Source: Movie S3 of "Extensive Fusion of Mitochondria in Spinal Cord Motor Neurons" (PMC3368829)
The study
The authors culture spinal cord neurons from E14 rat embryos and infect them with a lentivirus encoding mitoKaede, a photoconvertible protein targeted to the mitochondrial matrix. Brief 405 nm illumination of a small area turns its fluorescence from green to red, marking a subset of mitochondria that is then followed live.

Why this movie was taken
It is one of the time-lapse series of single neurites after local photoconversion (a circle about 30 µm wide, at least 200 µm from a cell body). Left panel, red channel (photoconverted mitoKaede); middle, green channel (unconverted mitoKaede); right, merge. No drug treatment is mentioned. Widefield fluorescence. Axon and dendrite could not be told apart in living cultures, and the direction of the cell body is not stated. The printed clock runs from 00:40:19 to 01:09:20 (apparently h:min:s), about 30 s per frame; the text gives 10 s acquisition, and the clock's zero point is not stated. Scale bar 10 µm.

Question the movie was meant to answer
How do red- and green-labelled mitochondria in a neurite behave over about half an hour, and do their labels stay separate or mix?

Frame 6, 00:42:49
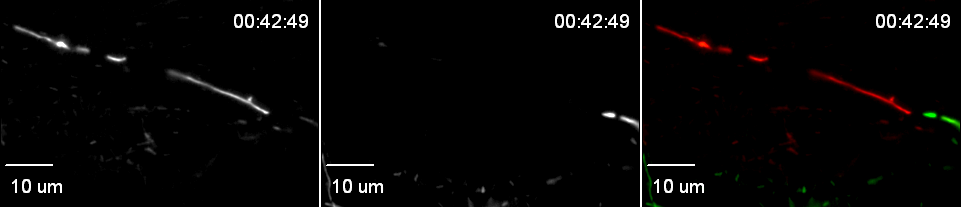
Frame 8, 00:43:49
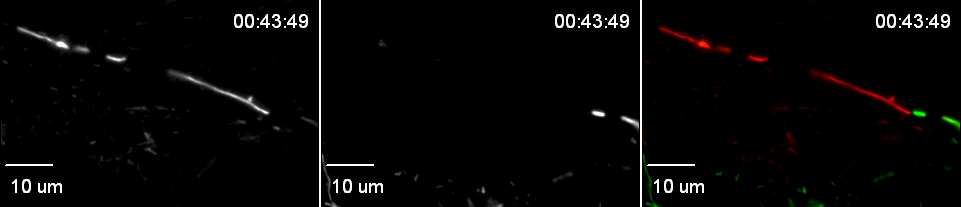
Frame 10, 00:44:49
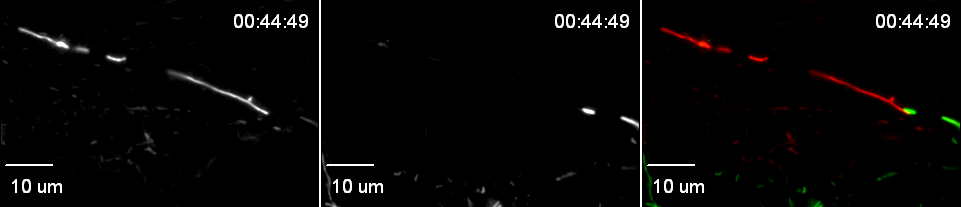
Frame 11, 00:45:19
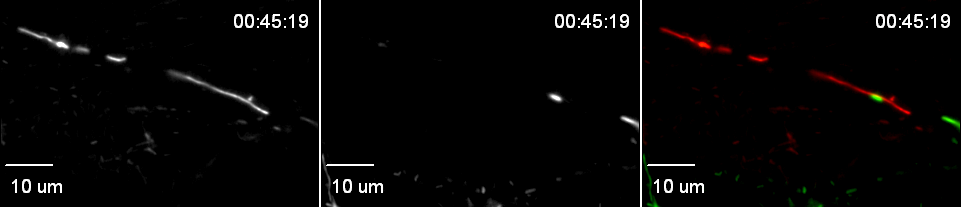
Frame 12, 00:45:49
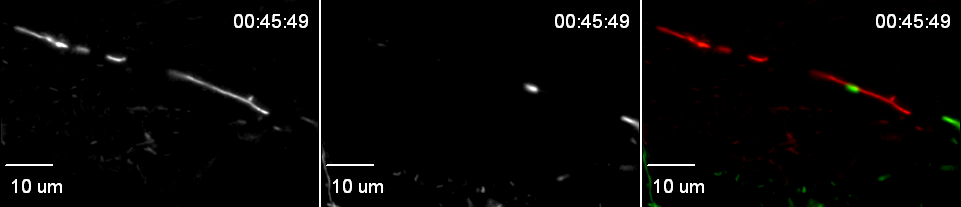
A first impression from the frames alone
One mitochondrion passes three docked mitochondria without detectable exchange, then mixes with the fourth only after minutes of overlap. Seen: the traveller overlaps the long, short and small converted mitochondria and leaves no detectable unconverted label in them. It then lies on the brightest one from about 00:49:49, and mixing becomes visible only around 00:54:19. Established: many neuronal mitochondrial contacts do not lead to fusion. Inference: dwell time, the partner's state or a local tether may gate fusion. The 90 s stop on the small dim profile without exchange argues that a pause of that length is not sufficient.

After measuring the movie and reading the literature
A moving mitochondrion bypasses three, merges with fourth
In one cultured spinal cord neurite, one travelling mitochondrion overlapped three others without measurably sharing its contents, then overlapped a fourth for about four minutes before the two merged.

What could not be tested comes first: a single widefield plane cannot show that two overlapping mitochondria touch, and one fusion cannot reveal its cause.

In this neurite one travelling mitochondrion overlaps four photoconverted residents. Three of the four gain no measurable green: the long one it slides along, the short one it crosses, and a small dim one where it stops for 90 s. The traveller keeps its own green, apart from a reversible dip of about 20% when it blurs, and shows no red when alone in the gap. The display is strongly black-clipped, so a small, brief exchange cannot be excluded. Full fusion can, because the same measurement clearly detects the fourth encounter.

The fourth encounter needs a correction. The traveller crosses the bright lump at frame 20 and parks on the thin rod beyond it through frame 26, with constant green. At frame 27 it slides back about 1.5 µm. Green leaves the blob from frame 28 and reaches the rod's tip by frame 32, where it stays to the end of the movie. This is mixing, not overlap.

Movie S2 gives one further fusion at 10 s spacing. A green organelle lies along a red one from about 09:09 to 10:29, edges still separable. At 10:39 it has slid partly off with no red ahead of it (103, baseline about 100); a slight rise at 10:49 (190) is followed by clear mixing from 10:59 (1,024, then 2,353 by 11:19). In S4, green movers cross three red residents; two show no clear lasting gain and one a small late rise, from 0.3 to 1.6 grey levels. S5 and S6 cannot test this.

So overlap of 80-90 s did not suffice, if it was contact. Dwell time is not refuted, since the partner that fused was also overlapped longest. Both fusions begin with or after renewed movement, but the traveller also slid past several ends without mixing, including the lump of its later partner, so sliding or tip contact is not sufficient. Partner state is unmeasured.

The paper reports the S3 fusion and, in Figure 3, a visitor that had not fused, but not this sequence or its delay. Low fusion efficiency is in print: one in 14 contacts in cortical neurons; selective fusion of passing mitochondria is proposed in fly axons. What remains new is one organelle's sequence of outcomes: a clear new case of a known kind. Many encounters in unclipped data at 1-2 s intervals would be needed for more.

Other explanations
1) No true contact during at least one pass (different depth or track). For: lateral offset 0.26-0.4 µm in f11-13 and f15 versus about 0.1 µm or less in f20-26; blur in f13-14. Against: offset near the resolution limit, colour registration not measured, offset on the small profile only 0.05-0.22 µm. About 50%; compatible with the best explanation.
2) Dwell time gates fusion. For: the partner with the longest overlap, about 4 min, is the one that fused. Against: 90 s and 80-90 s overlaps did not mix, but these are shorter, so a longer threshold is not excluded. About 25%.
3) Partner state or a tether. For: a fusion signal is proposed in fly axons. Nothing here measures it. About 25%.
4) Sliding or tip contact triggers fusion. For: in 2 of 2 fusions mixing follows renewed movement. Against: the traveller slid past both ends of the long resident, the short one, and the lump of the fourth itself at f20 without mixing; in S2 the mover also slid on over one end without mixing. So it is not sufficient. About 10%.
5) Kiss-and-run below the display floor. For: black clipping. Against: green conserved, no red in the gap. About 10%.
6) Early outer-membrane fusion with delayed matrix exchange. A matrix label cannot show it; the free slide at f27 speaks against. About 10%.
7) Optical overlap instead of mixing at the end: excluded, since green fills the rod to the tip until f59.

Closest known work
Nearest: PMC4798454 (opened; one-page abstract): one in every 14 contacts fuses in cultured cortical neurons and fusion depends on trafficking. Same: most contacts do not fuse. Left as new: only the sequence of one organelle past three partners and the delay before mixing with the fourth.
PMC4705540 (opened by passages): fly axons; residents recover label abruptly when movers pass, and a model lets other movers simply pass by. Same: selective fusion of movers with residents. Differs: no delay described in the passages read.
PMC8216566 (opened by passages): theory with a constant fusion probability per passage.
PMC3981180 and PMC3359327 (search abstracts only): contiguous mitochondria without matrix protein exchange; fusion followed by fission in HeLa/MEF.
Not read: Liu 2009, Twig 2010, Cagalinec 2013 (leads; a guessed id for the first was not in the collection). Delay and contact duration may be described there.

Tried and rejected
Repeated frames (none); panel misregistration (panels match the merge); drift (residents stay put); bleaching (red total 145-157k throughout). Bleed-through: faint green on the lump and the short mitochondrion precedes the traveller. Yellow in f20-26 is overlap: green sum and shape unchanged. A sliding or tip-contact trigger, which I favoured at first, is demoted by the non-fusing sliding end contacts. S4 null is weak: mean green before/after/late in three residents 2.6/3.6/2.6, 0.0/0.2/0.7, 0.3/0.1/1.6; the last shows a small late rise. Not run: green-red registration offset; exact contact count in S4.

